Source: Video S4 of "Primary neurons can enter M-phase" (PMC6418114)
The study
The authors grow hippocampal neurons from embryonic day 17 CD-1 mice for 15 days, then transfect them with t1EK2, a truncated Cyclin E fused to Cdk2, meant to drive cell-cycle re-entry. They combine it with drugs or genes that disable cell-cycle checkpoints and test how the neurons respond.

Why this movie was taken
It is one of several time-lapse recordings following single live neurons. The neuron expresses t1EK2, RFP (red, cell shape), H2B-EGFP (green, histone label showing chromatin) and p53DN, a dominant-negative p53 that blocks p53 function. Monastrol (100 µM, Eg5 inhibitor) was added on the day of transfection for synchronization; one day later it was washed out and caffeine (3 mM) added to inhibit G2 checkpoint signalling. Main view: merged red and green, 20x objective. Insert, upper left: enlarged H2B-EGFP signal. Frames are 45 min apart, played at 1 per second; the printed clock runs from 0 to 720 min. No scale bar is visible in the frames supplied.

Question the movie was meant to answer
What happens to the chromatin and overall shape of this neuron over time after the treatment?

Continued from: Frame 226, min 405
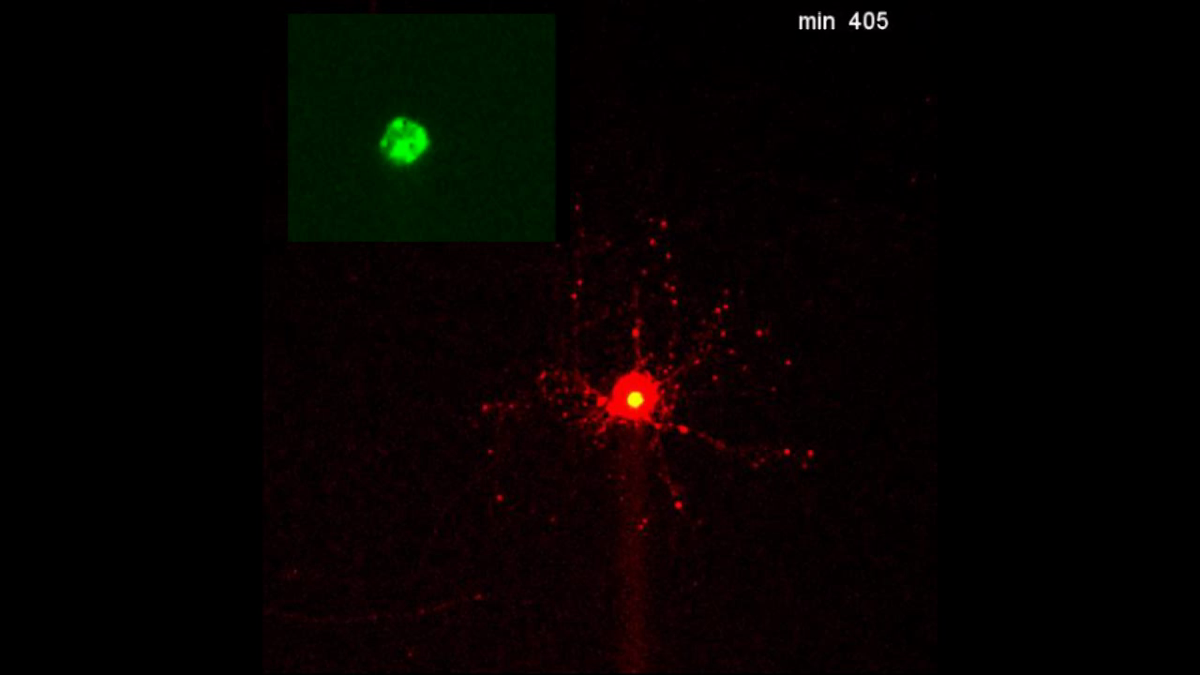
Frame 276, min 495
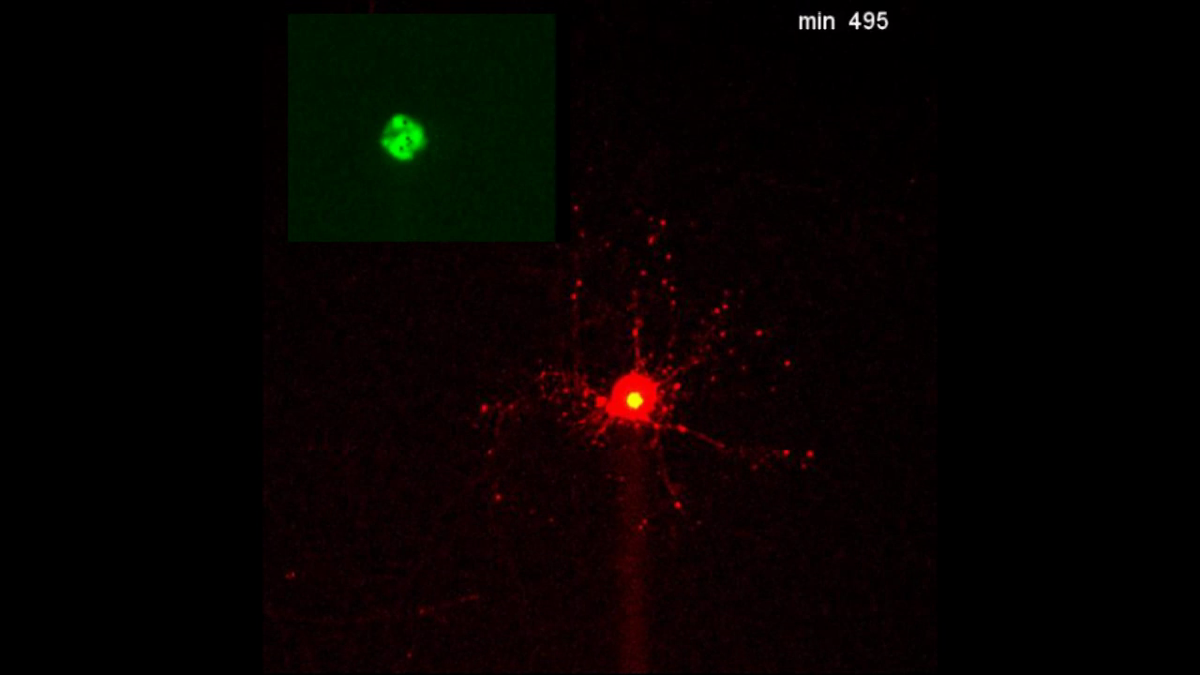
The neuron's chromatin stays condensed and tightens only slightly more, in contrast to the abrupt collapse before 405 minutes. Over these 90 minutes the H2B-EGFP nucleus loses another 6–7% of its diameter, almost all by 450 minutes, ending at about half its interphase area. Its dense mass contains small, sharp-edged dark holes, perhaps nucleolar remnants or other chromatin-free spaces. In another study, cultured neurons killed with staurosporine ended with condensed nuclei 35–41% of the normal area (PMC3599614), so this shrinkage is of the scale seen in dying neurons.

From 450 to 495 minutes the clumps and holes hardly move and do not turn. Mitotic chromosomes would be expected to congress, scatter or separate; the chromatin of companion neurons in M-phase spreads and loses its compact outline. No plate or chromosome sets appear here, so pyknosis is now the better reading than a prometaphase-like arrest, although H2B reports neither Cdk1 nor caspase activity. The chromatin has not broken into separate apoptotic-type bodies.

The soma keeps its RFP, so its membrane has probably not grossly ruptured, although its signal is too bright in the display to reveal a partial loss. Several proximal dendrites show clearer thin shafts, and some of their beads are smaller, suggesting surviving continuity, though focus could contribute. The arbor remains beaded.

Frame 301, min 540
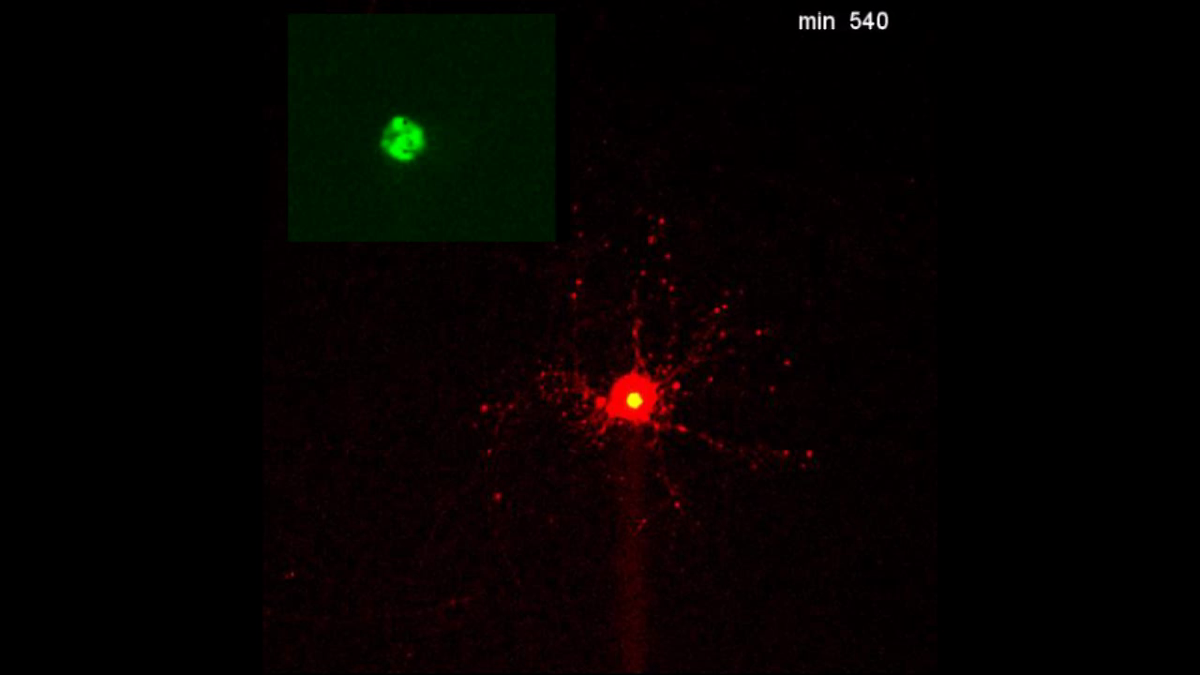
The neuron's condensed chromatin is now almost motionless, while its arbor looks dimmer and more interrupted. H2B-EGFP keeps the same size, outline and orientation as at 495 minutes, and only the visibility of some dark gaps changes. After at least 135 minutes condensed, with no plate, separation or turning, pyknosis is more likely than a living mitosis.

For the first time a faint, diffuse H2B-EGFP-channel signal stands out beside one edge of the nucleus, where none was clear before. Histone or its fragments may be leaking through a failing nuclear envelope, but autofluorescence from degenerating cytoplasm or attached debris could look the same.

The arbor loses about 15% of its RFP signal in 45 minutes, and two proximal dendrites whose shafts were continuous at 495 minutes now look like small beads with faint gaps. Pearling of a thin membrane tube without microtubule support would do this, but many structures dim together, so a focus change may explain much of it. The distant process also fades to a faint remnant. The soma's retained RFP argues against gross rupture.

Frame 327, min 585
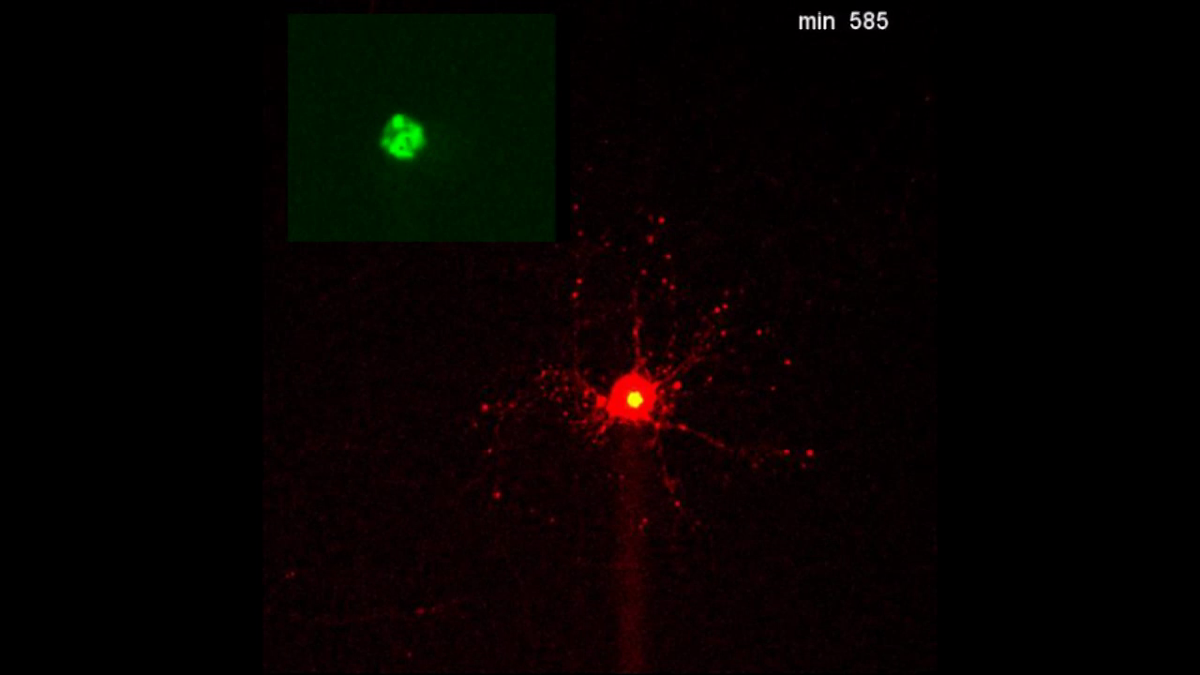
The neuron's arbor is held in a thin, beaded state rather than recovering or breaking further. Thin RFP-filled shafts connect the soma to several beaded dendrites, including two that looked broken at 540 minutes. Their large beads have not moved, so surviving membrane tubes, refilling slightly or returning to focus, explain this better than regrowth.

Chromatin remains locked in its compacted form after at least 180 minutes. The H2B-EGFP mass keeps its size, and its clumps sit in the same arrangement and orientation, with no plate, separating chromosomes or detached bodies. Such immobility fits collapsed, pyknotic chromatin better than chromosomes held on a working or half-built spindle. The faint haze beside one edge of the nucleus has become stronger, which makes a passing fluctuation less likely; leakage of histone remains a guess. The retained RFP in the soma still argues against gross rupture.

In the distant process, a bright varicosity sits where one was visible from 405 to 495 minutes, with a faint thread still running ahead of it. It has brightened in place, by filling or by returning to focus, so the process shows no sign of renewed transport or growth.

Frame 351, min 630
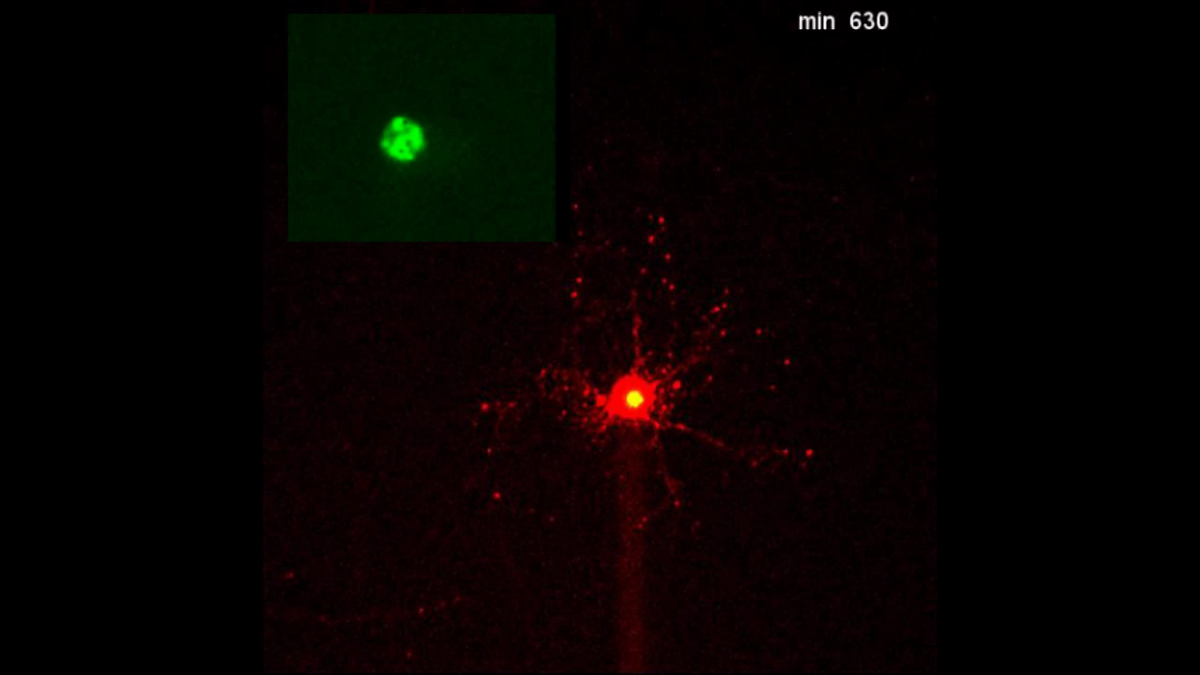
The neuron is holding in its damaged but unruptured state, with chromatin still compact at least 225 minutes after it condensed. The H2B-EGFP mass keeps its size and orientation, and its clumps lie where they did at 585 minutes; slight changes in the dark gaps are no more than a small focus change would cause. Living mitotic chromosomes, even in arrest, would be expected to jostle, so this stillness fits pyknosis that has stopped short of fragmentation. Caspase activity or spindle labelling would be needed to prove it. The haze beside the nucleus persists.

The large dendritic beads stay in place, probably because they remain attached to the substrate. The thin link along the long branch beside the soma fades, while a fine bridge between beads on a lower branch becomes clearer, so there is no consistent loss or recovery. RFP still fills the soma.

In the distant process, the varicosity stays where it is, and the thread ahead of it persists and looks more continuous. The process is probably a static remnant with some of its membrane tube intact.

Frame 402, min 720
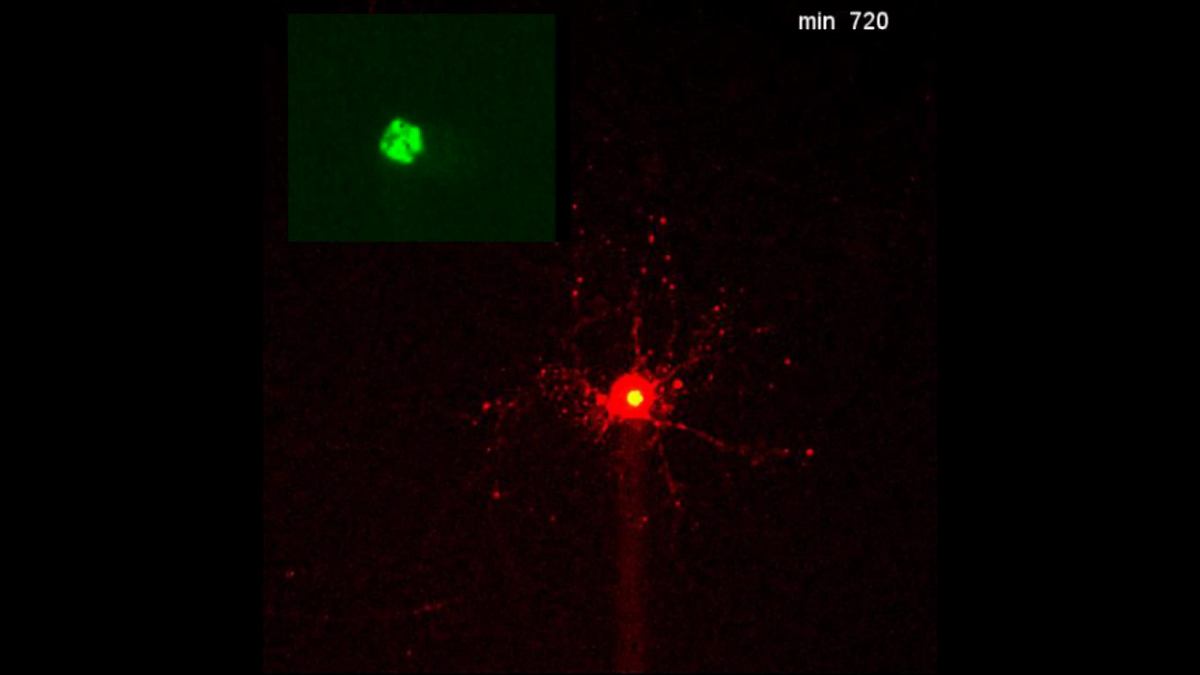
The neuron ends the recording neither divided nor fragmented, its chromatin still compact at least 315 minutes after condensation was first seen. The H2B-EGFP mass keeps its size and orientation and becomes only slightly more angular, with the same main clumps. No plate, separating chromosomes or detached bodies appear by 720 minutes. A mitotic entry that stalled is not formally excluded, but dendritic breakdown about 270 minutes before condensation, a compact shrunken outline and nearly motionless chromatin together point to death from interphase by pyknosis.

The haze beside one edge of the nucleus is now at its strongest and looks patchy. It may be histone or its fragments escaping as the nuclear envelope fails, or autofluorescent degenerating cytoplasm; either would be a late sign of damage inside a cell body that still looks whole.

Thin RFP-filled shafts show again near the soma, including a curved branch that was barely visible, while large beads stay put. Surviving membrane tubes coming back into focus explain this better than regrowth. The soma holds its RFP, so gross rupture remains unlikely.

The distant process loses most of its forward thread, leaving a short faint segment.

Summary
The Cyclin E–Cdk2 fusion is meant to push this postmitotic neuron into DNA replication, while p53DN and caffeine weaken the checkpoints that would normally hold it before mitosis. From 0 to 90 min the neuron kept a branched, RFP-filled arbor and a smooth interphase nucleus that turned steadily inside the soma. By 135 min its dendrites had beaded, probably through cytoskeletal failure or calcium or osmotic stress, and the soma had become more compact; the sustained nuclear turning stopped after 180 min. Many fine links had faded by 270 min, but large beads stayed in place and some thin shafts persisted to the end. The chromatin stayed interphase-like through 360 min. By 405 min it had abruptly condensed into bright clumps, and by 495 min the nucleus had lost nearly a third of its diameter. It then stayed compact and almost motionless to 720 min, with no metaphase plate, chromosome separation or detached bodies, while a faint haze grew beside it from 540 min. The soma retained RFP, so gross membrane rupture is unlikely, though partial loss would not show.

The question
The movie clearly answers what visibly happens: the dendrites bead first, between 90 and 135 min, and the chromatin condenses about 270 min later, between 360 and 405 min. Frames 00, 90, 360, 540 and 720 show the sequence, and 405 fixes the condensation. The neuron neither divides nor fragments its nucleus by 720 min. The sequence is best read as death from interphase, ending in pyknosis, which is also how the authors' legend describes it. A companion neuron given the same treatment that entered M-phase (Video S5) did the reverse: its chromatin spread into a ragged mass and its dendrites beaded only later. A brief mitotic entry is not formally excluded, because H2B-EGFP does not show DNA replication, Cdk1 activity or envelope breakdown. The cause of death stays open, since one neuron cannot separate t1EK2 from caffeine or the other manipulations.

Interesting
First, the dendrites failed about 270 min before the chromatin condensed. The order is certain for this cell; its meaning is not. Dendritic damage may trigger nuclear collapse, or both may follow from the treatment, including caffeine-induced calcium release. Calcium imaging with caffeine-only and t1EK2-only controls, plus calpain inhibition, would separate these.

Second, the chromatin stayed condensed for at least 315 min without fragmenting, and from 450 min its clumps kept almost the same arrangement. I am confident of the stillness and fairly confident that it means pyknosis. Live lamin and caspase reporters, followed by phospho-histone H3 staining of the same cell, would test this; Cdk1 inhibition should prevent condensation only if it is mitotic. A lamin reporter would also show whether the late haze is histone leaking from a failing nucleus.

Third, thin shafts repeatedly reappeared between stationary beads, so some membrane continuity probably survived. My confidence is moderate because focus varied. Photobleaching one bead and watching RFP recover, with z-stacks and a membrane marker, would test continuity; washing out caffeine would test reversibility.

